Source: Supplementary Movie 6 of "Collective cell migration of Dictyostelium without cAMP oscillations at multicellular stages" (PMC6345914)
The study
The authors film living Dictyostelium discoideum, a social amoeba whose starved cells gather into mounds and then form migrating multicellular slugs. They use fluorescent reporters to follow cAMP signalling and the PIP3 signalling upstream of cAMP production, and ask how these relate to collective cell movement at each stage.

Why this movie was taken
It looks at PIP3 signalling in intact multicellular bodies. Cells express PHAkt/PKB-GFP (green), the PIP3-binding PH domain of Akt/PKB fused to GFP; the reporter is in the cytosol and moves to the plasma membrane where PIP3 rises. The strain is not stated for this movie; it is probably wild-type Ax2, with no drug or added cAMP mentioned. Three panels, labelled in the frames: left, a loose mound; middle, a tight mound; right, a slug. Confocal images every 10 s for 20 min; the printed clock reads min:s. Scale bar 50 µm.

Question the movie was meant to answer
Where in the cells is the PIP3 reporter found at each of the three stages, and how, if at all, does its distribution change over time?

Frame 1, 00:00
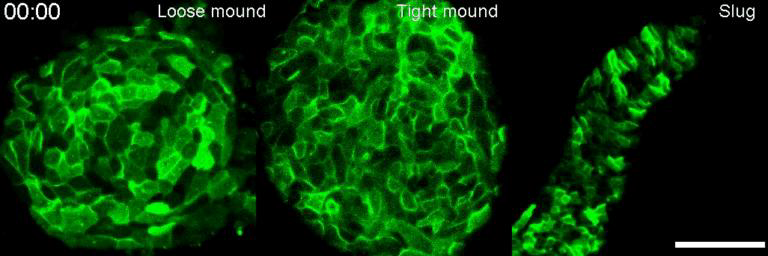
Each of these bodies is a crowd of starved Dictyostelium cells that move together while touching. In aggregating cells, extracellular cAMP binds G-protein-coupled receptors and, through Ras, activates PI3-kinase; PTEN removes the PIP3 it makes. PIP3 recruits PH-domain proteins such as CRAC, which helps switch on adenylyl cyclase so that the cell relays cAMP, and it also promotes actin-driven protrusion at the front. PHAkt/PKB-GFP therefore reports where this pathway is active. If periodic cAMP waves still drive it, the reporter should move on and off membranes in recurring bouts, whereas sustained or contact-dependent signalling should leave lasting membrane patches.

At the start, the loose-mound cells hold much of their reporter in the cytosol, with thin enriched edges and a few stronger patches where neighbours meet; flattened cells curve around the periphery, as if circling. Uniformly bright cells probably just express more reporter. Tight-mound cells show clearer membrane arcs around darker interiors, often on only part of the outline, suggesting polarised PIP3. Slug cells carry intense patches or bands at one edge, many lying across the long axis toward the narrow end, probably the tip. Where two membranes touch, I cannot tell which cell owns the signal, and one frame cannot separate a transient response from a stable one.

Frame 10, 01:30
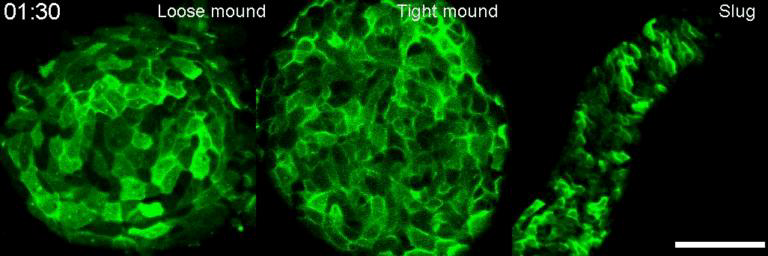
Loose-mound cells are circling together while they signal in brief, local bouts. The crowd moves clockwise around the mound at roughly 2.5 µm/min. In a cluster right of the mound's centre, PHAkt/PKB-GFP leaves the cytosol for the cell edges by 00:20, outlines them sharply through about 00:40, and is largely cytosolic again by 01:20–01:30. PI3-kinase probably outpaces PTEN briefly, then the response adapts and PIP3 is removed, as expected of cells relaying cAMP pulses. Neighbours toward the lower side lose their edge patches earlier, while cells farther right and at the upper left sharpen only around 01:00–01:20. This staggering suggests a travelling signal, possibly rotating, but one pass cannot establish a repeating wave.

Tight-mound cells show no such circling and keep membrane arcs throughout. Slug cells advance together toward the narrow end, now clearly the tip, at about 3 µm/min. Their bright bands end abruptly on the tip-facing side and shade off behind, which fits PIP3 at each cell's leading edge, and the bands travel with the cells. Signalling in both bodies therefore looks more sustained, though 90 s could miss a slower rhythm.

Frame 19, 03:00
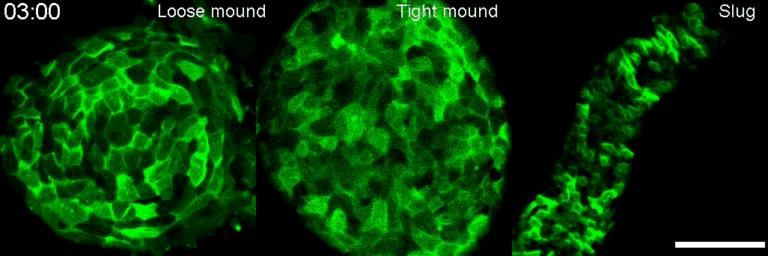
Loose-mound cells are now passing a second round of PIP3 signalling through the mound. PHAkt/PKB-GFP concentrates on cell edges near the top by about 02:00, in the inner left cells by 02:10–02:30, in the outer left and lower cells by 02:30–02:50, and then in the cluster right of centre by 03:00. That cluster last responded around 00:20–00:40, so the order suggests a wave circling anticlockwise in roughly two and a half minutes, probably relayed cAMP reactivating PI3-kinase in cells that have recovered from adaptation. The cells themselves keep circling clockwise, so they move into the oncoming wave, as chemotaxis would require. Many edges brighten on only one side, most sharply toward the direction of travel, so the response looks polarised to the front.

Tight-mound cells can also lose their membrane signal collectively: their arcs weaken from about 02:00, and by 03:00 most interiors have filled with reporter, although focus drift may add to the softening. This is probably PTEN outpacing PI3-kinase, but whether the arcs return is unknown.

Slug cells carry their edge bands tipward with no collective return to the cytosol, which still favours sustained signalling.

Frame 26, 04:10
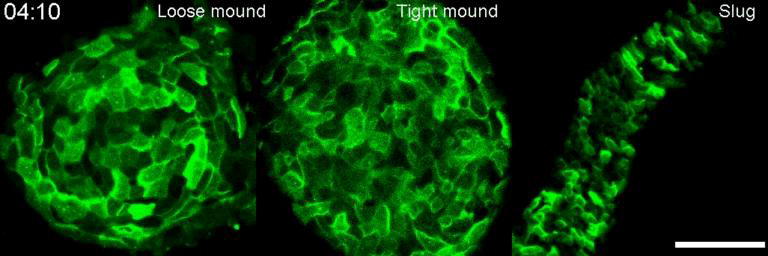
Tight-mound cells now regain membrane PIP3, so the loss I described was reversible. Their interiors stay filled with PHAkt/PKB-GFP until about 03:20. Edges then sharpen from about 03:40, clearly so along the periphery, and by 04:10 many interior cells also carry arcs, often on one side only. PI3-kinase activity has probably overtaken PTEN again, perhaps driven by a new cAMP pulse. Many bright cells keep their places while their edges sharpen, which favours real signalling, though a focus shift could contribute. One recovery does not establish a rhythm.

Loose-mound cells remain out of phase with one another. The upper-central group loses its sharp edges and fills with reporter by about 03:40, as expected of adaptation, while cells toward the right sharpen from 03:40 and upper-right neighbours follow by 04:10. This is consistent with a travelling, possibly circling wave.

Slug cells keep edge patches that shift and shorten individually, without a collective release.

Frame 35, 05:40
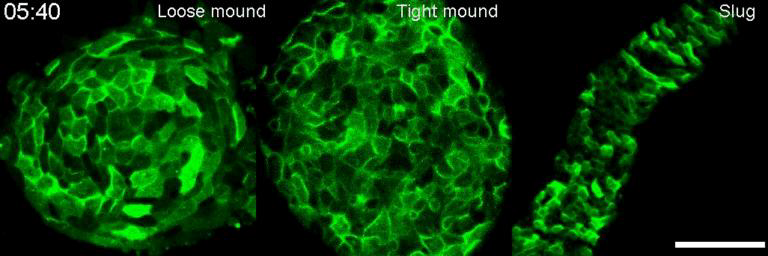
Loose-mound cells are passing a third round of PIP3 signalling around the mound. PHAkt/PKB-GFP sharpens on cell edges at the upper right by 04:20, at the top by 04:40, in the inner left cluster around 05:00–05:10, and in the outer left and lower-left cells by 05:30–05:40, after they had been largely cytosolic. The order repeats the last pass, some two and a half to three minutes later, which strengthens the case for an anticlockwise rotating wave, probably relayed cAMP. Outer left cells sharpen some 30 s after their inner neighbours, and their edges from the previous pass also lasted later, until about 04:40–04:50. The front therefore seems to trail outward, as a spiral arm would.

In the left cluster, PIP3 rises first on the upper sides, which face the oncoming wave and are also the cells' fronts as they circle clockwise. This fits chemotaxis against the wave, with PI3-kinase strongest at the front, although the cells were already moving this way before it arrived.

Tight-mound cells retain their recovered arcs, which become widespread by 05:40. Slug cells keep strong edge bands, still without collective release.

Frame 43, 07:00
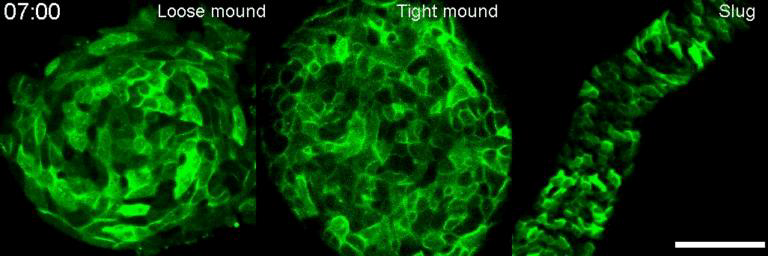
Loose-mound cells carry the third PIP3 wave through the lower half of the mound and back to where it began. After the lower-left cells, those along the bottom edge sharpen around 06:10–06:20. Thin outlines then appear among cells at the lower right by 06:20–06:30, and upper-right cells regain sharp edges by 06:50–07:00, about two and a half minutes after their last response at 04:20. This return strongly supports an anticlockwise rotating wave. Behind the front, PHAkt/PKB-GFP refills the cytosol of the top cells by about 06:20 and of the left and lower-left cells by 06:30–07:00. PTEN is probably clearing PIP3 as they adapt, preparing them for the next pulse.

Tight-mound cells keep many membrane arcs, now for over three minutes since recovery, so their earlier loss has not repeated at the loose-mound rhythm. Slug cells reshape individual edge patches as they shift, but still do not release the reporter together, consistent with sustained, local PIP3 signalling.

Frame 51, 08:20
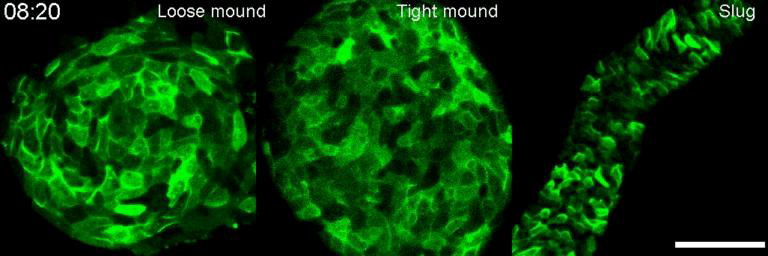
Tight-mound cells are losing membrane PIP3 together for a second time. Their arcs soften in the interior by about 07:30–07:50 while outlines along the sides persist, and by 08:20 PHAkt/PKB-GFP fills most cells, leaving only weak edges. The first loss bottomed out near 03:00, so a slow cycle of roughly five minutes is possible, with PTEN again outpacing PI3-kinase. Bright cells largely hold their places, which argues against focus drift as the whole cause. Two losses do not prove periodicity.

Loose-mound cells carry a fourth wave in the same anticlockwise order. Top cells are sharp-edged at 07:10, the left cluster follows by 07:30–07:40, about two and a half minutes after its last response, and lower-left cells by 08:10–08:20. Several left cells are brightest on their upper edges, facing the oncoming wave, while upper-right cells behind it refill with reporter.

Slug cells only reshape their edge bands, so sustained, local signalling still fits.

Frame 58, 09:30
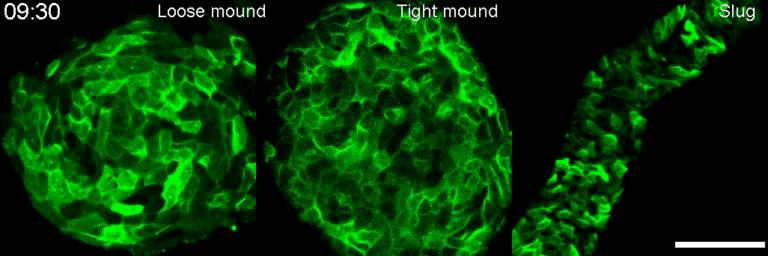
Tight-mound cells regain membrane PIP3 for a second time. PHAkt/PKB-GFP is most cytosolic around 08:40. Thin edges return around the periphery by 09:00, and by 09:30 arcs are widespread and strongest in the outer cells, while parts of the interior lag. The first recovery ran from about 03:40 to 04:10, so the repeat some five minutes later strengthens the case for a slow, nearly collective oscillation, probably recurrent cAMP signalling with adaptation. Bright cells again hold their places, making focus drift a poor sole explanation.

Loose-mound cells now carry two PIP3 fronts at once. The fourth wave runs along the bottom by 08:40–09:00 and reaches the lower right by about 09:20–09:30, while left and lower-left cells refill behind it. Meanwhile a fifth wave follows early: edges sharpen at the top by 08:30–08:50, and inner left cells sharpen their upper edges by 09:00–09:20, only about 90 s after their last response, while most outer left cells are still quieter. These cells have evidently recovered from adaptation within that time. A second spiral arm would explain two fronts in one mound.

Slug cells carry their edge bands tipward without collective release.

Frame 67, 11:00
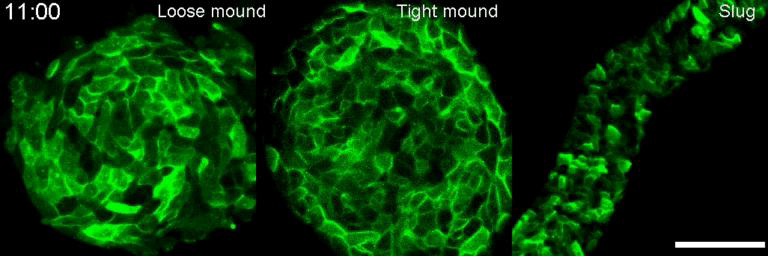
Loose-mound cells are passing a fifth PIP3 wave through the lower half while another enters the upper half. PHAkt/PKB-GFP sharpens on outer left edges by 09:40–10:00 and on lower-left and inner lower cells by 10:00–10:20. Bottom cells gain outlines around 10:20–10:40, and the bright lower-right cells become edged by 11:00. Outer left and lower-left cells respond a little under two minutes after their last response and have largely refilled with reporter by 11:00, probably as PTEN clears PIP3 during adaptation. The cluster right of centre sharpens around 10:20–10:30, while the lower-left cells are still responding, and inner upper and upper-left cells follow by 10:40–11:00. Two regions on opposite sides, both moving anticlockwise, fit a two-armed spiral better than one front. Each front is no faster than before, so cells are triggered sooner because two waves now share the circuit.

Tight-mound cells complete their second recovery: arcs spread from the periphery into much of the interior and are strongest at the lower right. They held arcs similarly after the first recovery, so the slow cycle still fits.

Slug cells carry individual edge bands forward without collective release.

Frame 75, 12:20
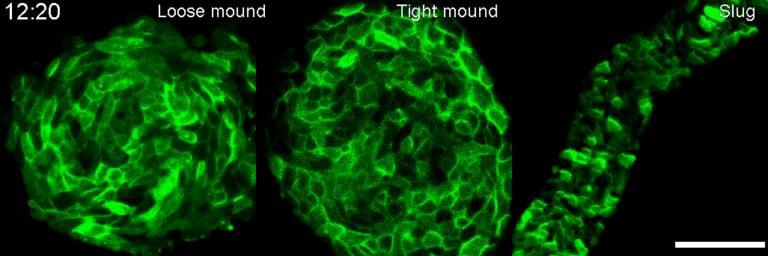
Loose-mound cells carry a sixth PIP3 wave down the left side and into the lower half. PHAkt/PKB-GFP sharpens on left edges by 11:30, spreads through the lower-left cells by 11:40–11:50, then empties from the cytosol of two inner lower cells onto their outlines by 12:10–12:20. One of these cells brightens first on the side facing the oncoming wave, again suggesting polarised PI3-kinase activity at the front of a clockwise-circling cell. Outer left cells respond again after a little under two minutes, against about two and a half in the early passes. Edges also sharpen right of centre and along the right periphery by 12:10–12:20, so two regions roughly opposite each other are again active together. A second rotating arm accounts for the shorter interval without faster waves: each front still takes about four minutes to circle, and two of them pass any cell in that time. Cells must still recover from adaptation quickly enough to answer both.

Tight-mound cells keep peripheral outlines, but parts of the interior look more cytosolic by 12:20. This may begin a third loss, roughly when a five-minute cycle predicts.

Slug cells still carry their edge bands individually.

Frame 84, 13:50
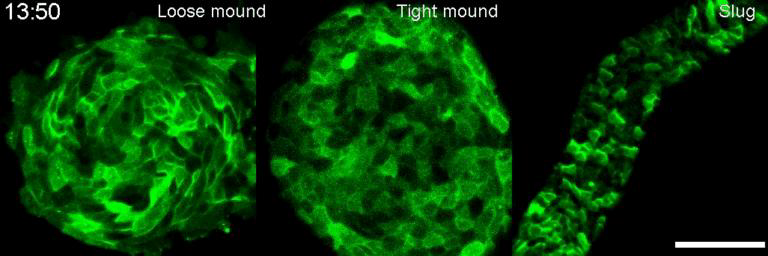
Tight-mound cells complete a third collective loss of membrane PIP3. Interior cells refill with PHAkt/PKB-GFP by about 12:50–13:00; some outer cells, especially along the right side, keep sharp edges until about 13:20, and by 13:50 nearly all cells look cytosolic. The low points, near 03:10, 08:40 and 13:50, are almost evenly spaced, which strongly supports a slow oscillation of about five and a quarter minutes. Total reporter signal barely changes between high and low phases, so the reporter is moving between membrane and cytosol. Outer cells lag the interior by half a minute at most, so the loss is nearly synchronous across the mound, with no rotating front.

Loose-mound cells pass the sixth wave onward: inner lower cells stay edged until about 13:00, then refill as lower-right cells gain outlines by 13:00–13:20. Inner upper-left cells sharpen by 13:20, and left edges follow by 13:40–13:50, a little over two minutes after their last response. Edges right of centre fade by 13:20 but return by 13:50, possibly as the other arm passes.

Slug cells carry individual edge bands forward without collective release.

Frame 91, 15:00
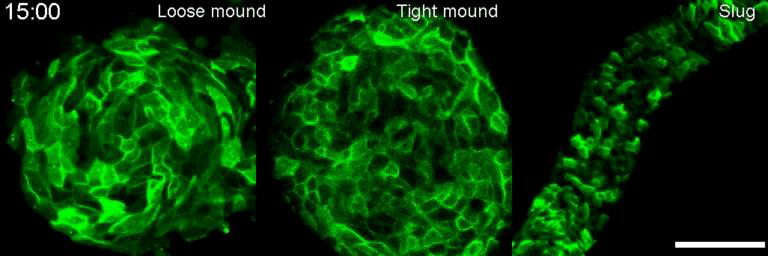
Tight-mound cells regain membrane PIP3 for a third time. They stay largely cytosolic at 14:00, thin edges appear around the periphery at 14:10–14:20, and by 14:40 arcs are widespread in the outer cells; by 15:00 many interior cells carry them too, though parts of the centre lag. Comparable recoveries came near 04:10 and 09:30, so onset as well as loss now repeats every five to five and a half minutes. PI3-kinase probably overtakes PTEN within tens of seconds when a new cAMP pulse arrives, whereas membrane PIP3 then lasts for minutes.

In the loose mound, the seventh wave turns around the inner region. Inner lower-left cells move PHAkt/PKB-GFP onto their outlines at 14:10–14:20, about two minutes after the previous wave there, a small cell near the centre follows by 14:40, and a long lower-right cell by 14:50–15:00. Left cells meanwhile refill with reporter. This order fits a rotating spiral.

Slug cells still carry individual bands forward.

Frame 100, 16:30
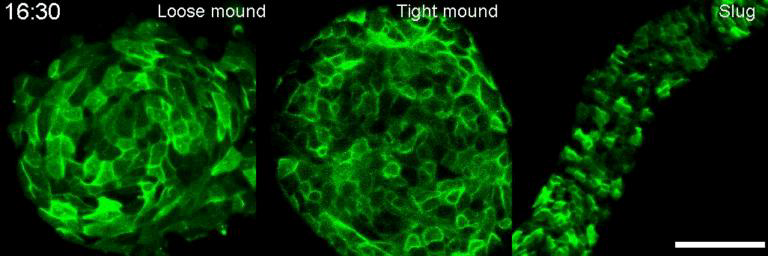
Loose-mound cells carry an eighth PIP3 wave from the left side into the inner lower region. Upper-left cells sharpen by 15:20 and left cells by 15:30–15:40, just under two minutes after their last response. Inner lower-left cells move PHAkt/PKB-GFP to their edges by 16:00, and the long lower-right cell, refilled at 15:40–16:00, is edged again by 16:20–16:30, only about 90 seconds after its previous response. Left cells have by then largely refilled, so adaptation still follows the front. The cluster right of centre sharpens at 15:30–15:40, alongside the left cells, and at 15:50 cells at the left and lower right are sharply edged together across the mound. Two arms, each taking about four minutes to circle, would bring a front past every two minutes. Mutant Dictyostelium aggregates lacking TgrB1 and TgrC1 likewise pass from one-armed to two-armed cAMP spirals (PMC6478855). Any cell in such a pattern must recover from adaptation within that interval.

Tight-mound cells hold their third recovery: arcs sharpen along the periphery and fill in across the interior, though a lower-left patch remains diffuse. This long membrane-bound phase matches earlier cycles.

Slug cells carry individual bands forward without collective release.

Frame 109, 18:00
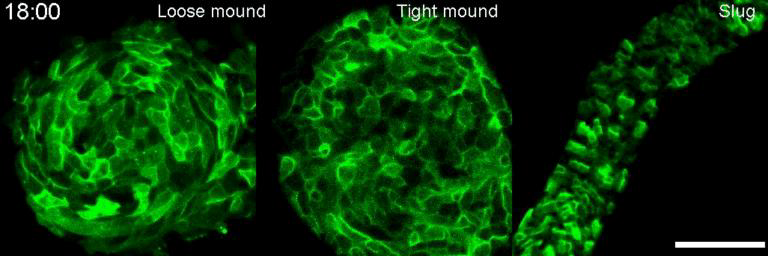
Loose-mound cells carry a ninth PIP3 wave down the left side. After the inner lower-left cells release PHAkt/PKB-GFP into the cytosol by 17:00, upper-left cells sharpen at 17:00–17:20 and a long left cell at 17:20–17:30. The inner lower-left pair then empties its cytosol onto its edges between 17:40 and 18:00, when the lower-left cells also sharpen. Left and inner cells both repeat just under two minutes after their last response, so the two-armed pattern holds a steady interval. The left cell brightens first at its upper end, which faces the oncoming wave and leads its clockwise travel. This again fits chemotaxis with PI3-kinase strongest at the front, and outer cells are still circling at about 3 µm/min.

Tight-mound cells begin to soften: interior arcs grow more diffuse by 18:00 while peripheral outlines persist. This resembles 12:20, about one slow cycle earlier, and may start a fourth loss.

Slug cells carry individual bands forward.

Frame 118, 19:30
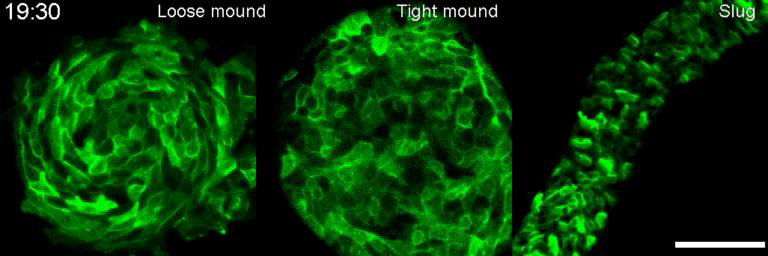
Tight-mound cells complete a fourth collective loss of membrane PIP3. Interior arcs fade through 18:30–19:00, and PHAkt/PKB-GFP fills most cells by 19:00–19:20 while some right-side edges persist. The low point comes a little over five minutes after the one at 13:50, so the slow oscillation holds. Thin outlines sharpening at the upper-left periphery by 19:20–19:30 may begin the next recovery, again from the outside in.

In the loose mound, the ninth wave leaves the inner lower-left pair, which refills with reporter by 18:40, as lower-right cells gain edges at 18:20–18:30. A tenth wave follows: inner upper-left cells sharpen by 18:30–19:00, then the long left cell regains an edge by 19:00–19:20, just under two minutes after its last response. The cluster right of centre is edged at the same time, again fitting two spiral arms of relayed cAMP.

Slug cells only carry individual bands forward, without collective release, so sustained, local PIP3 signalling remains the best reading.

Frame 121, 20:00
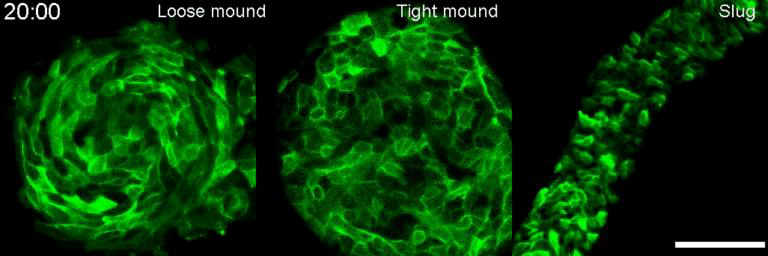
Tight-mound cells regain membrane PIP3 for a fourth time, confirming that the late loss was reversible. PHAkt/PKB-GFP sharpens on upper-left and peripheral edges by 19:40, and by 20:00 arcs reach many interior cells while parts of the centre lag. Earlier recoveries reached this state near 04:10, 09:30 and 15:00, so the slow rhythm of five to five and a half minutes persists, probably driven by recurrent cAMP.

In the loose mound, the cluster right of centre and the left cells refill with reporter by 19:50–20:00 as they adapt. Meanwhile the wave moves on: a small lower cell sharpens by 19:40–19:50, and thin inner lower cells, outer lower-left cells and upper inner cells are edged by 20:00.

Slug cells end as they began, with persistent individual bands. Across these three bodies, PIP3 signalling goes from rotating waves, to slow near-collective oscillation, to sustained local patches, though each stage is one sample.

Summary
Dictyostelium cells in multicellular bodies make PIP3 when PI3-kinase outpaces PTEN, and in aggregating cells extracellular cAMP triggers this through receptors and Ras. PHAkt/PKB-GFP leaves the cytosol for the membrane as PIP3 rises and returns as cells adapt.

Loose-mound cells circled clockwise at about 2.5 µm/min while about ten PIP3 waves passed anticlockwise, so the cells moved into the waves. Until about 07:30 one front dominated and returned roughly every 2.7 minutes. From about 08:30 two fronts mostly circled together, and a region responded about every two minutes, although each front took about four minutes to go round.

Tight-mound cells did not circle. They held membrane PIP3 for minutes, then lost it nearly together around 03:10, 08:40, 13:50 and 19:00–19:10, and regained it by about 04:10, 09:30, 15:00 and 20:00.

Slug cells advanced toward the tip at about 3 µm/min and kept PIP3 in individual patches from 00:00 to 20:00, without a shared cycle. cAMP itself was not imaged here, so its role as the driver is inferred.

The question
In loose mounds, the reporter alternates between cytosol and cell edges in rotating waves, strongest on the side facing the direction of travel. Left cells show this at 05:00–05:40, 07:30–07:40, 11:30 and 17:20–17:30, with cytosolic refilling between. In tight mounds, it forms lasting membrane arcs interrupted by slow, collective losses (compare 05:40 with 08:40 and 13:50). Total signal barely changes and bright cells keep their places, so real redistribution is likelier than focus drift. In slugs, it stays in bands that end sharply on the tip-facing side and travel with the cells (00:00, 11:00, 20:00), which fits a lasting leading-edge signal. Each stage is one body, and touching membranes hide which cell owns a given band.

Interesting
Loose-mound cells are triggered sooner once a second wave arm appears, although the fronts do not circle faster. I am fairly sure of the two arms and unsure why they formed. Mutant aggregates lacking TgrB1 and TgrC1 also change from one-armed to two-armed cAMP spirals (PMC6478855). Imaging cAMP and PIP3 together, and adding local cAMP pulses to start an extra arm, would test the cause.

Tight-mound cells lose and regain PIP3 about every five and a third minutes. In the same study's cAMP movie, a tight mound shows waves about every 4.4 minutes, so a cAMP rhythm is plausible. I am sure of the rhythm and moderately sure of this cause. Two-reporter imaging through the depth of the mound would test it.

Slug cells keep moving and keep a tip-facing PIP3 band with no detected cycle, although other workers report periodic cAMP waves in slugs (PMC6478855). PIP3 may have become sustained by contact or polarity, or its oscillation may be too weak to see here. Mosaic labelling, and blocking PI3-kinase or cAMP relay, would separate these.

